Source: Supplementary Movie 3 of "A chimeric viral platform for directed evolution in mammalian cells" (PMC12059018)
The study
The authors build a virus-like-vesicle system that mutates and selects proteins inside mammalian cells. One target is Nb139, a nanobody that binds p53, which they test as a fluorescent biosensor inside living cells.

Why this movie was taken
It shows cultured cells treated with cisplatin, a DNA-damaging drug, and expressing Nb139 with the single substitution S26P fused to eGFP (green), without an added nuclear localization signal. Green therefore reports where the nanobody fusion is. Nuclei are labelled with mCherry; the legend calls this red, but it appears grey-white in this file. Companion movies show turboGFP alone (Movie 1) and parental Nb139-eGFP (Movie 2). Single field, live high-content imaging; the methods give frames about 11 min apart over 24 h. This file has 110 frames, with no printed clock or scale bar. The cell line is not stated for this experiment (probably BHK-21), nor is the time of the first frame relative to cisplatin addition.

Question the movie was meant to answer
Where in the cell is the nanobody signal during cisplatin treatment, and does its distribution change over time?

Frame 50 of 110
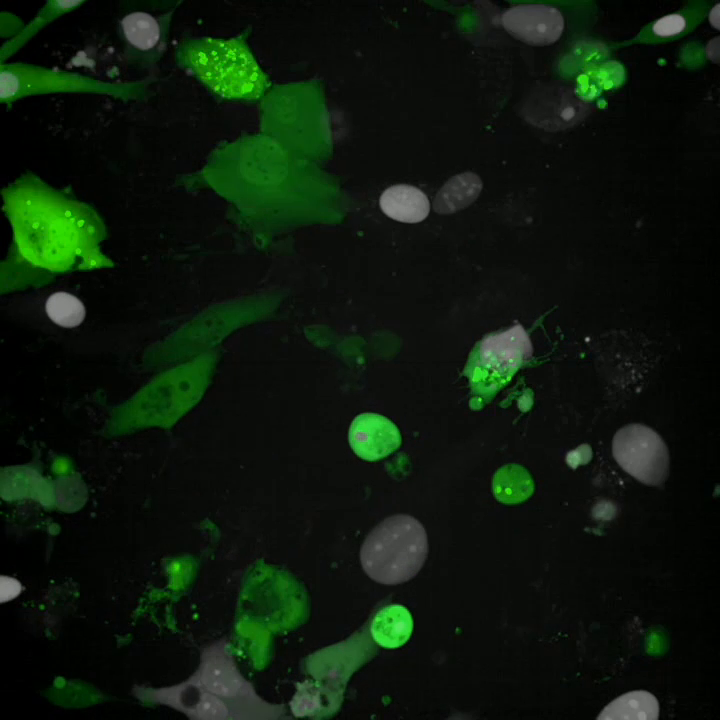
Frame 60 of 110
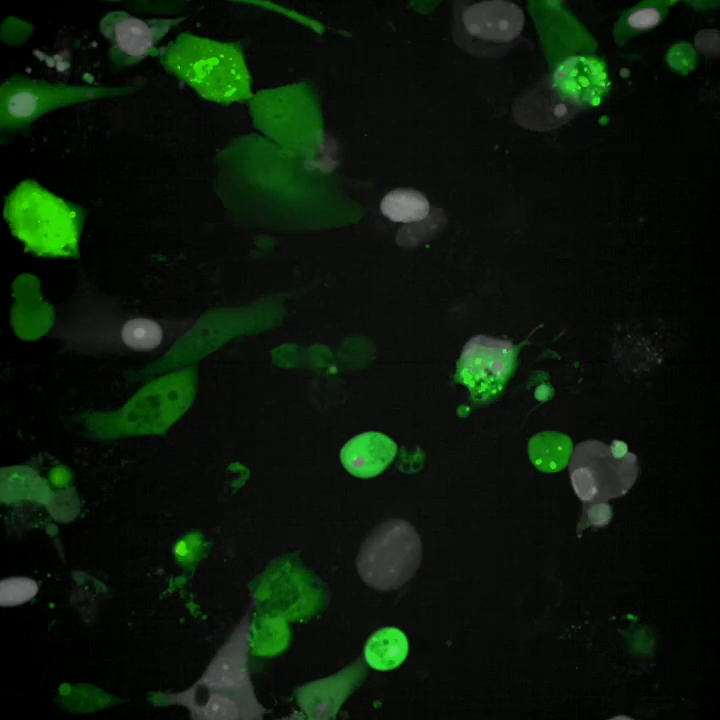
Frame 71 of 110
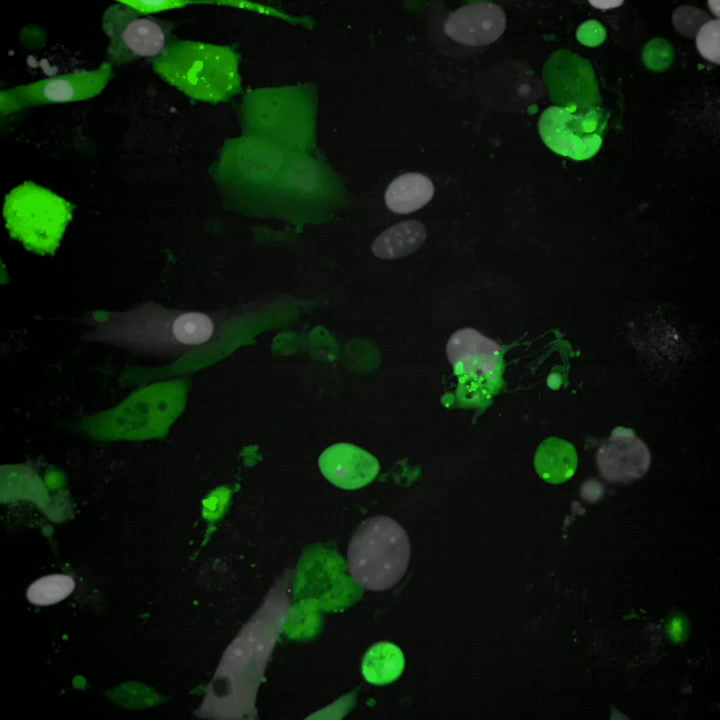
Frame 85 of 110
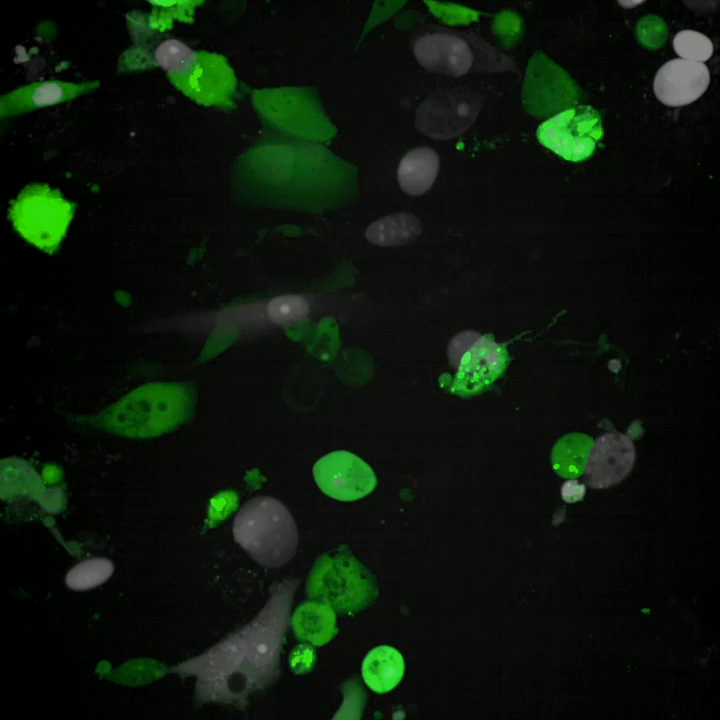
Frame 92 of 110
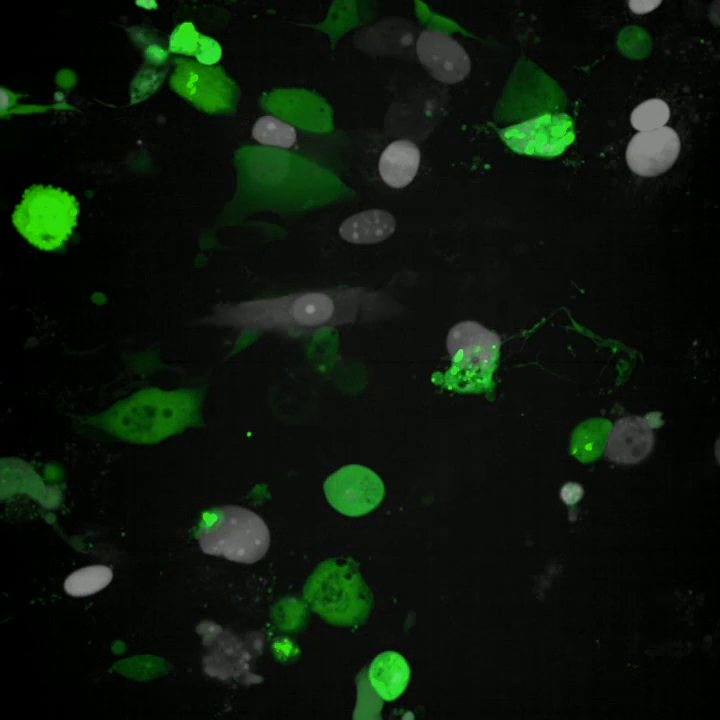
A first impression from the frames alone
A migrating cell gains cytoplasmic mCherry partway through the movie and keeps it for about 10 h. Seen: the nucleus can be followed in from the edge with no obvious labelled cytoplasm through about frame 50. By frame 57 a long labelled cytoplasm surrounds it, and the cell goes on moving and remains uncollapsed at frame 110. The nucleus stays brighter than the cytoplasm and intact in outline. Established: nuclear envelope rupture during migration releases import cargo, usually followed by repair and re-import. Inference: a rupture or pore/import defect with poor re-import could explain the lasting leak; alphavirus proteins or DNA damage could impair import. The earlier notes treated this cell only late and did not record the onset.

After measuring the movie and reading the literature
Nuclear red label slowly leaks in some cells
In a few cells filmed after cisplatin, a red protein normally kept in the nucleus seeped into the rest of the cell over hours while the cell stayed spread out; two of the five such cells collapsed later in the film.

What cannot be tested comes first. There is no untreated movie, the mCherry construct is not described, nuclei are clipped at the display ceiling (the paper labels the channel 'Saturated'), and there is no reporter for pores, rupture or caspases. Cause and mechanism therefore stay inferred.

What is seen: a nucleus enters from the left edge with nothing labelled around it. From about frame 45 its cytoplasm brightens, mainly over the next two hours, until the whole elongated cell is visible; it remains spread at frame 110. The nucleoplasm dims, uncovering a nucleolus-like spot. The observation holds, with an earlier and more gradual onset.

The proposed test asked for a step loss in the nucleus matching the cytoplasmic gain. It cannot be completed: early loss is hidden and displayed total rises. The unclipped cytoplasm does favour a ramp over a step, 55 against 242. In Movie 2 the upper-right nucleoplasm, mostly below the ceiling, falls as a ramp too, 72 against 2,212.

A census of green-negative nuclei followed for at least 30 frames gave 4 leaking of 18 in three movies, including the turboGFP control; a binucleate leaking cell was added by eye. The nanobody is thus not required in these cells, nor is long-range migration.

Several results narrow the claim. Nuclear dimming alone is not specific: one nucleus went from 110 to 76 with little cytoplasmic gain and then died suddenly. Only 2 of 5 leaking cells collapsed in view, and some Movie 2 cells appear to keep a labelled cytoplasm throughout. Leakage is not shown to predict death.

My best reading is gradual failure of nuclear retention through pores, import or persistent small leaks in stressed cells. A single migration rupture fits less well, since repair usually takes 10-15 min; repeated ruptures between frames remain possible, and extra mCherry synthesis may contribute.

The paper does not discuss this, although one Supplementary Fig. 8 panel shows a leaking cell from Movie 2 without comment. The nearest published result is cisplatin-induced, Bax-dependent release of nuclear proteins with rupturing bubbles. What is left as new is the slow, bubble-free time course and the retained nucleolus-like pool in a handful of cells: a new case of a known kind.

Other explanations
1. One migration-driven rupture with failed repair, about 13%. For: lasting leak in a moving cell; the main rise takes only about 2 h. Against: not one step in 2 of 2 cells with usable fits; repair usually takes 10-15 min; the Movie 2 upper-right and Movie 1 cells leak without crossing the field. Repeated ruptures between 11-min frames cannot be excluded and belong to the favoured class.

2. More mCherry made than import can hold, about 12%. For: displayed total rises. Against: nucleoplasm dims in the same cells. A contribution is not excluded.

3. Focus, spreading or hidden faint cytoplasm, about 5%. For: the left edge is clipped to 0. Against: sharp nuclear edge and nucleolar spot; other examples lie on visible background.

4. Overlap with a neighbour, about 1%: the label travels with this nucleus.

5. Viral import block, about 4%: untested. The reported pore block is by New World alphavirus capsid.

6. Bleaching or gain change, under 1% as full explanation: cannot label cytoplasm, and other nuclei stay bright.

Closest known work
NEAREST: PMC7184752 (review, opened at passages). Cisplatin sends nucleophosmin, nucleolin and histone H1 from nucleus to cytosol in MEFs, Bax/Bak-dependent and caspase-independent, before late apoptosis; live GFP-nucleolin shows repeated bubbles that rupture. Same: drug and direction of release. Different: no bubble seen, gradual hours-long course, nucleolus-like pool retained, probably BHK-21 cells, mechanism untested. What is left as new is only this time course in five cells.

PMC13761373 (opened at passages): NLS-GFP rupture at blebs, rapid loss, repair in 10-15 min.
PMC4926186 (opened at passages): New World alphavirus capsid blocks pores.
PMC7501853 (abstract only): cisplatin and Bax/Bak redistribute nesprins.
PMC10476967 (abstract only): sublethal caspases trim nuclear pores.

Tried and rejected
Total-mCherry conservation: unusable because of clipping. First tracker lost two cells; wider search and the census recovered them. The central main-movie nucleus was dropped as a control because a neighbour overlaps it. My earlier description of the lower-left control as flat was too strong: it varies and ends about 16 units lower. One Movie 1 nucleus had a ring rise of 8 to 16 with no nuclear loss and was not counted as leaking. The census misses merged, dim or short-lived nuclei, so 4 of 18 is not a population frequency. Nanobody as cause is disfavoured: the measured cells have no green excess and the turboGFP movie has a case.

